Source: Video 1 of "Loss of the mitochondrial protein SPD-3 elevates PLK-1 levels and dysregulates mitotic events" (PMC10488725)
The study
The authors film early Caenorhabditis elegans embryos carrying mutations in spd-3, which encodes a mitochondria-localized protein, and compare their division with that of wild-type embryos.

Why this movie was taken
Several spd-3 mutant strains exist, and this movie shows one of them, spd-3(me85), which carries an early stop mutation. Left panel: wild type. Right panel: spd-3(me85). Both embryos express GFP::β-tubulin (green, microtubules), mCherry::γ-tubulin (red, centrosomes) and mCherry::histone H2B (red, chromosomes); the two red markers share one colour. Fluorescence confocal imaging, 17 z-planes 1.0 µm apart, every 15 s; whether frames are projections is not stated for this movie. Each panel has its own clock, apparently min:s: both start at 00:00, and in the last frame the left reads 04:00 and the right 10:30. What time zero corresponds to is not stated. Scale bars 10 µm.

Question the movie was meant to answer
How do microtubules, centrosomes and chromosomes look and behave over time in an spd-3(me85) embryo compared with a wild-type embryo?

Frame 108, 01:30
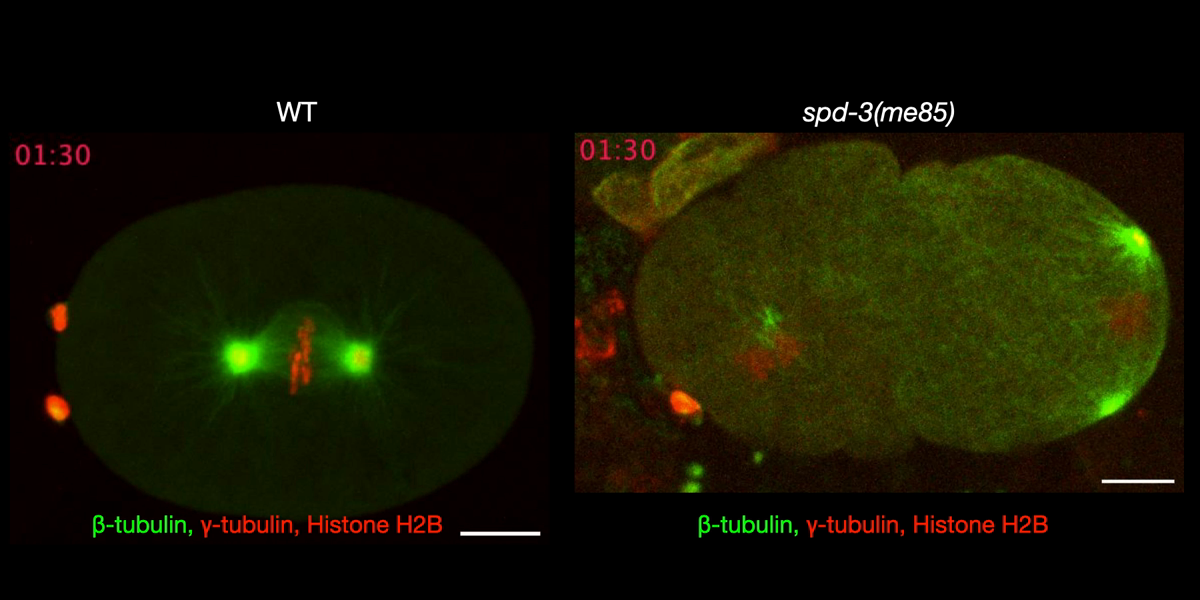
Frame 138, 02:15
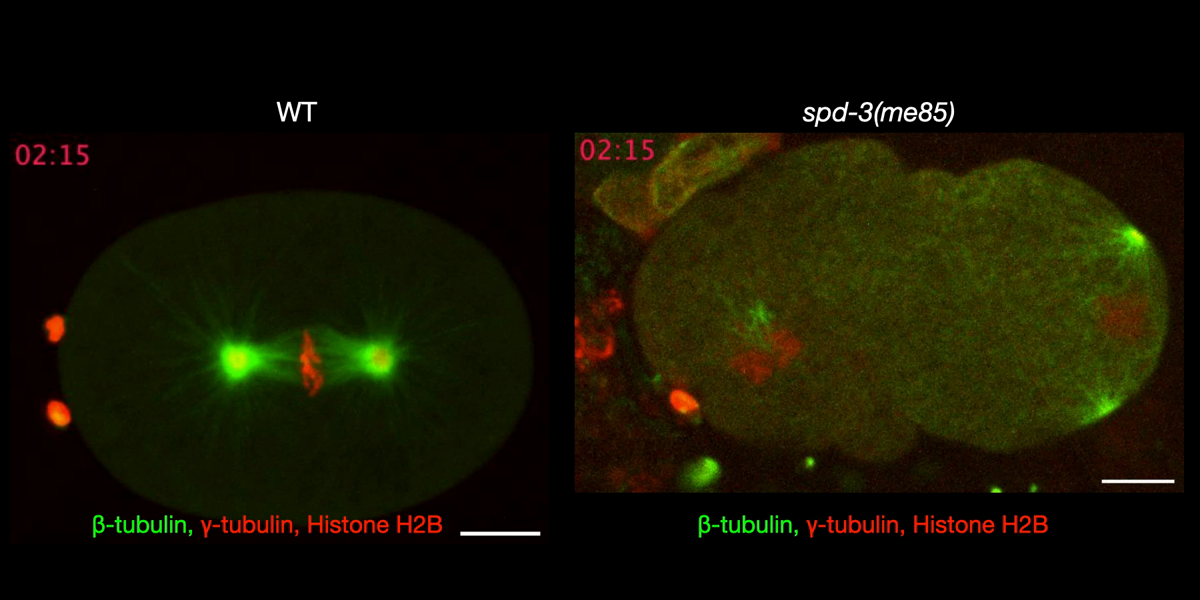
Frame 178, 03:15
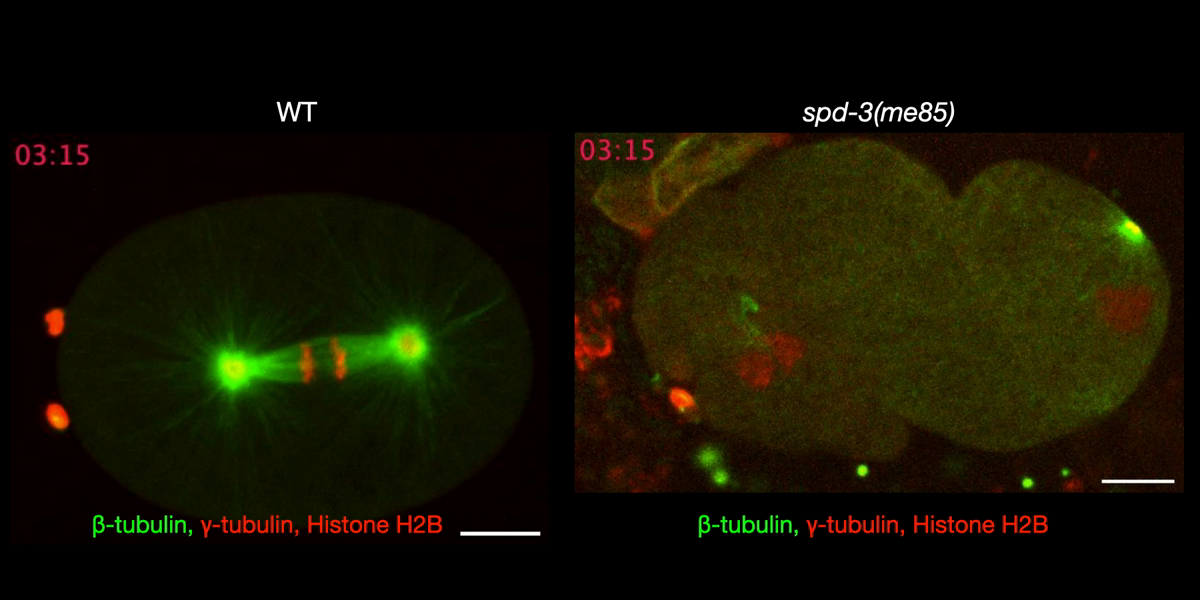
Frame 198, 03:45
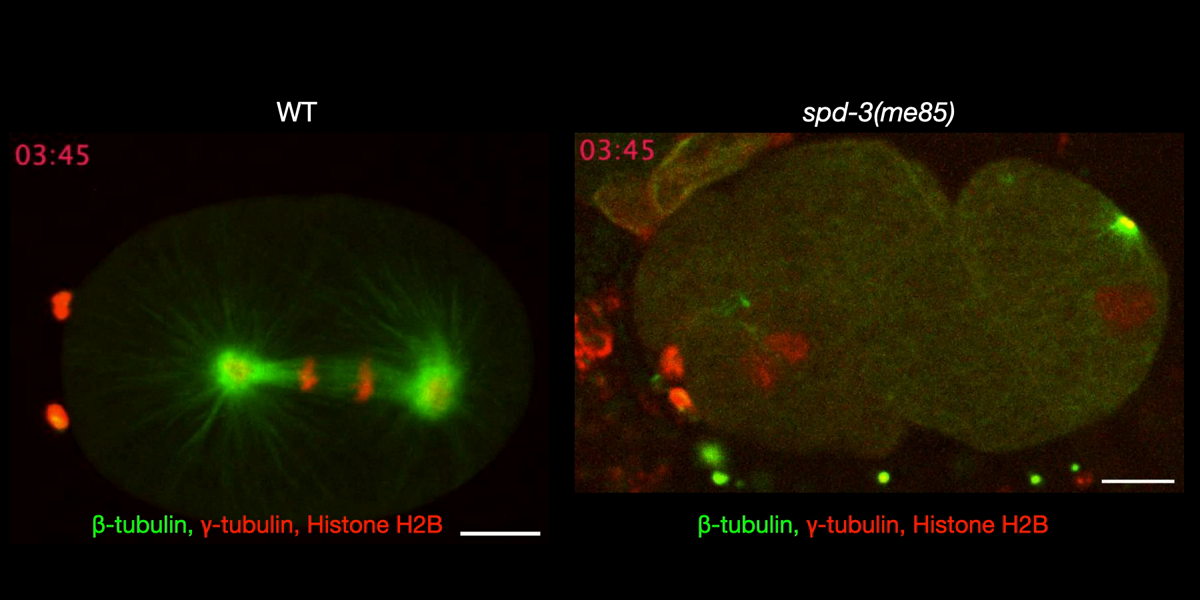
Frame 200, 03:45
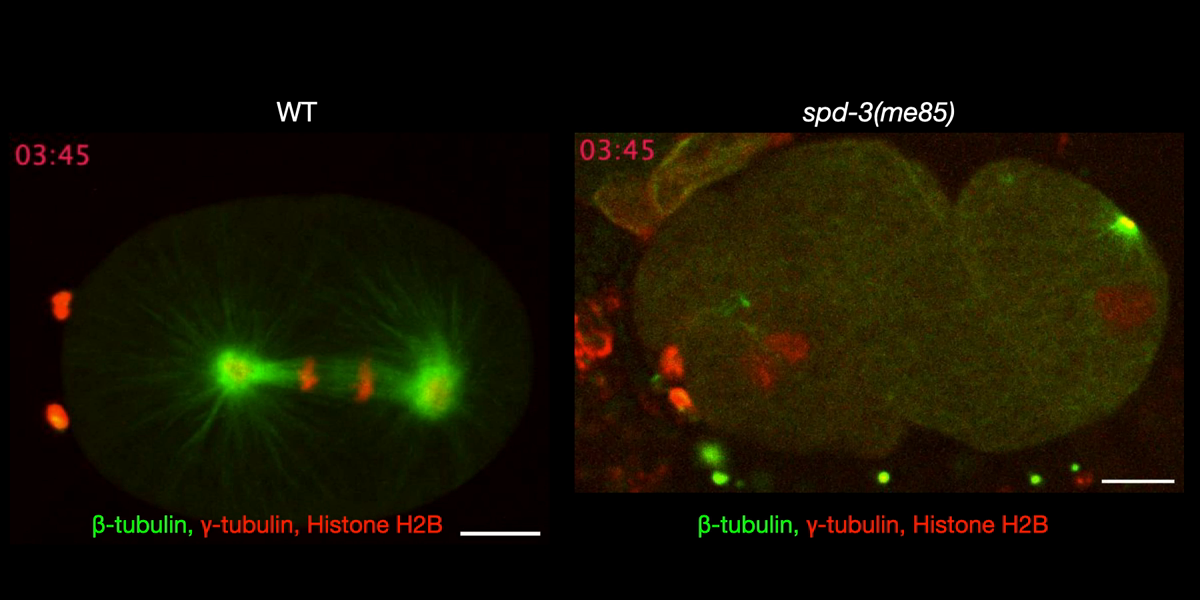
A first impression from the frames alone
Two adjoining maternal nuclei. Seen: The maternal chromatin looks like two bodies by 01:30 and two separate rounded nuclei by 07:00, each later containing bright threads. Established: A normal zygote has one oocyte pronucleus, and spd-3(me85) oocytes have poor homolog pairing. Inference: Chromosomes dispersed during meiosis may have formed separate envelopes, or a meiotic set was retained. Unequal chromosome sharing between the nuclei would produce aneuploidy independently of failed migration.

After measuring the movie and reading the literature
Egg chromosomes in two touching nucleus-like bodies
In the one spd-3(me85) worm embryo filmed, the mother's chromosomes sit in two touching nucleus-like bodies instead of one, probably because the egg's last meiotic division went wrong, although neither the cause nor a separate envelope round each body was tested.

Two things are untested and come first: no nuclear envelope is labelled, and there is one me85 embryo. What follows describes two chromatin bodies in that embryo; two closed nuclei are an inference.

A normal worm zygote has one nucleus from the egg and one from the sperm. Here the egg's chromatin, in the anterior half, is mainly one irregular patch at first, two-lobed by 00:45, and exactly two bodies at 31 of 37 time points from frame 78 to 438. Three time points merge them and three give extra pieces. The centres move from about 4.2 to 5.7 µm apart. Late in the film the bodies are about 6 and 5.5 µm wide, with a waist at all five late time points measured, roughly half to two thirds of the left body's width; two early time points are less clear. Each body develops its own bright threads.

Some measurements weaken the case. The dip in brightness between the bodies is shallow, and the single sperm nucleus has a similar internal dip, so brightness alone cannot separate two nuclei from one lobed nucleus. The sperm nucleus was only thresholded, not put through the waist test. The brightness ratio of the two bodies shifts from about 0.6 to 1.5 and the right one fades late, so the suggested unequal sharing of chromosomes is unsupported.

The most likely cause is a faulty end to oocyte meiosis. The lobes appear as chromatin decondenses beside a disorganised tubulin cluster, which later stretches towards both cortical chromatin and the two bodies, as a dissolving meiotic spindle might. me85 oocytes are known to carry unpaired chromosomes. Whether a few scattered chromosomes or a whole retained set made the second body is unsettled; several bright anterior bodies mildly disfavour a retained set.

The finding does not repeat: 0 of 3 scoreable embryos of the weaker allele oj35 show it. A fourth has a stray chromosome of unknown origin.

The paper cites this movie for "severe meiotic defects". Its Fig S1C holds two faint unmarked thread groups, but I found no mention of two maternal nuclei. Multiple maternal pronuclei after failed meiosis II, with slow migration, are published for cyclin B3 depletion. The earlier spd-3 embryo paper could not be read. This is therefore a modest new case of a known kind. Envelope labelling, full z-stacks from meiosis onward and counts in many me85 embryos would decide it.

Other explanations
1. A whole meiotic set retained (failed second polar body), giving two pronuclei, about 20%. For: two bodies of similar size and a disorganised inner spindle remnant; cyclin B3 loss gives this. Against: at least two, perhaps three, bright chromatin bodies lie at the anterior edge (Fig S1C). Their identity is untested, and the first polar body can divide.
2. One lobed maternal nucleus cut by the focal plane, about 18%. For: the bodies touch at all times, the dip is shallow and resembles that within the male nucleus, 3 of 37 time points merge them, and the early waist is irregular. Against: a clear waist at 5 of 5 late time points, separate threads, and an arrangement kept for many minutes while the pair moves. Fig S1C, which looks like a later view of the same embryo, still has two faint thread groups about 5 µm apart (by eye).
3. Noise or centrosome label, about 2%. Against: signal well above cytoplasm (peaks above 50, SD about 4) over more than 30 time points, and the bodies are not tubulin-bright. Small extra pieces at frames 1 and 148-168 lie near the tubulin cluster and may be bleed-through or γ-tubulin; they were not counted as nuclei.

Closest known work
- Nearest, opened: PMC2991249 (passages). cyb-3(RNAi) embryos fail meiosis II, the spindle floats from the anterior cortex, and "either multiple maternal pronuclei or a single diploid pronucleus" results; pronuclear migration is slow and compared to dynein loss. Same: extra maternal pronuclei with poor migration. Differs: gene, and failed second polar body is documented there but not here.
- PMC3649994 (passages): same allele; pairing defect, univalents, dynein-like mitotic defects, detached centrosomes, large DNA masses in embryos. The passages read do not mention maternal pronuclear number.
- PMC10488725 (source, passages): "severe meiotic defects" only.
- PMC10156168 (not opened, abstract only): PLK-1 in oocyte meiosis and polar body extrusion; a possible link only.
- PMC2147968 (Dinkelmann 2007, spd-3) and PMC2164971 (sought as a dynein paper) were unavailable, so an earlier report of this in spd-3 cannot be excluded. That dynein loss gives extra female pronuclei is memory, untested.
What is left as new: only that one me85 embryo shows two maternal chromatin bodies.

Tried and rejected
A first segmentation used a background box that the chromatin drifted into; it was discarded and redone. Intensity dip as proof of separation was rejected: shallow, and matched by a dip inside the male nucleus. DNA share and chromosome counts were rejected because focus changes. The stray chromosome in V2 oj35 was not counted as a repeat. V2 was removed from the count of scoreable embryos. The file opened as V4 was unusable. Not run: watershed and waist tests on the male nucleus.

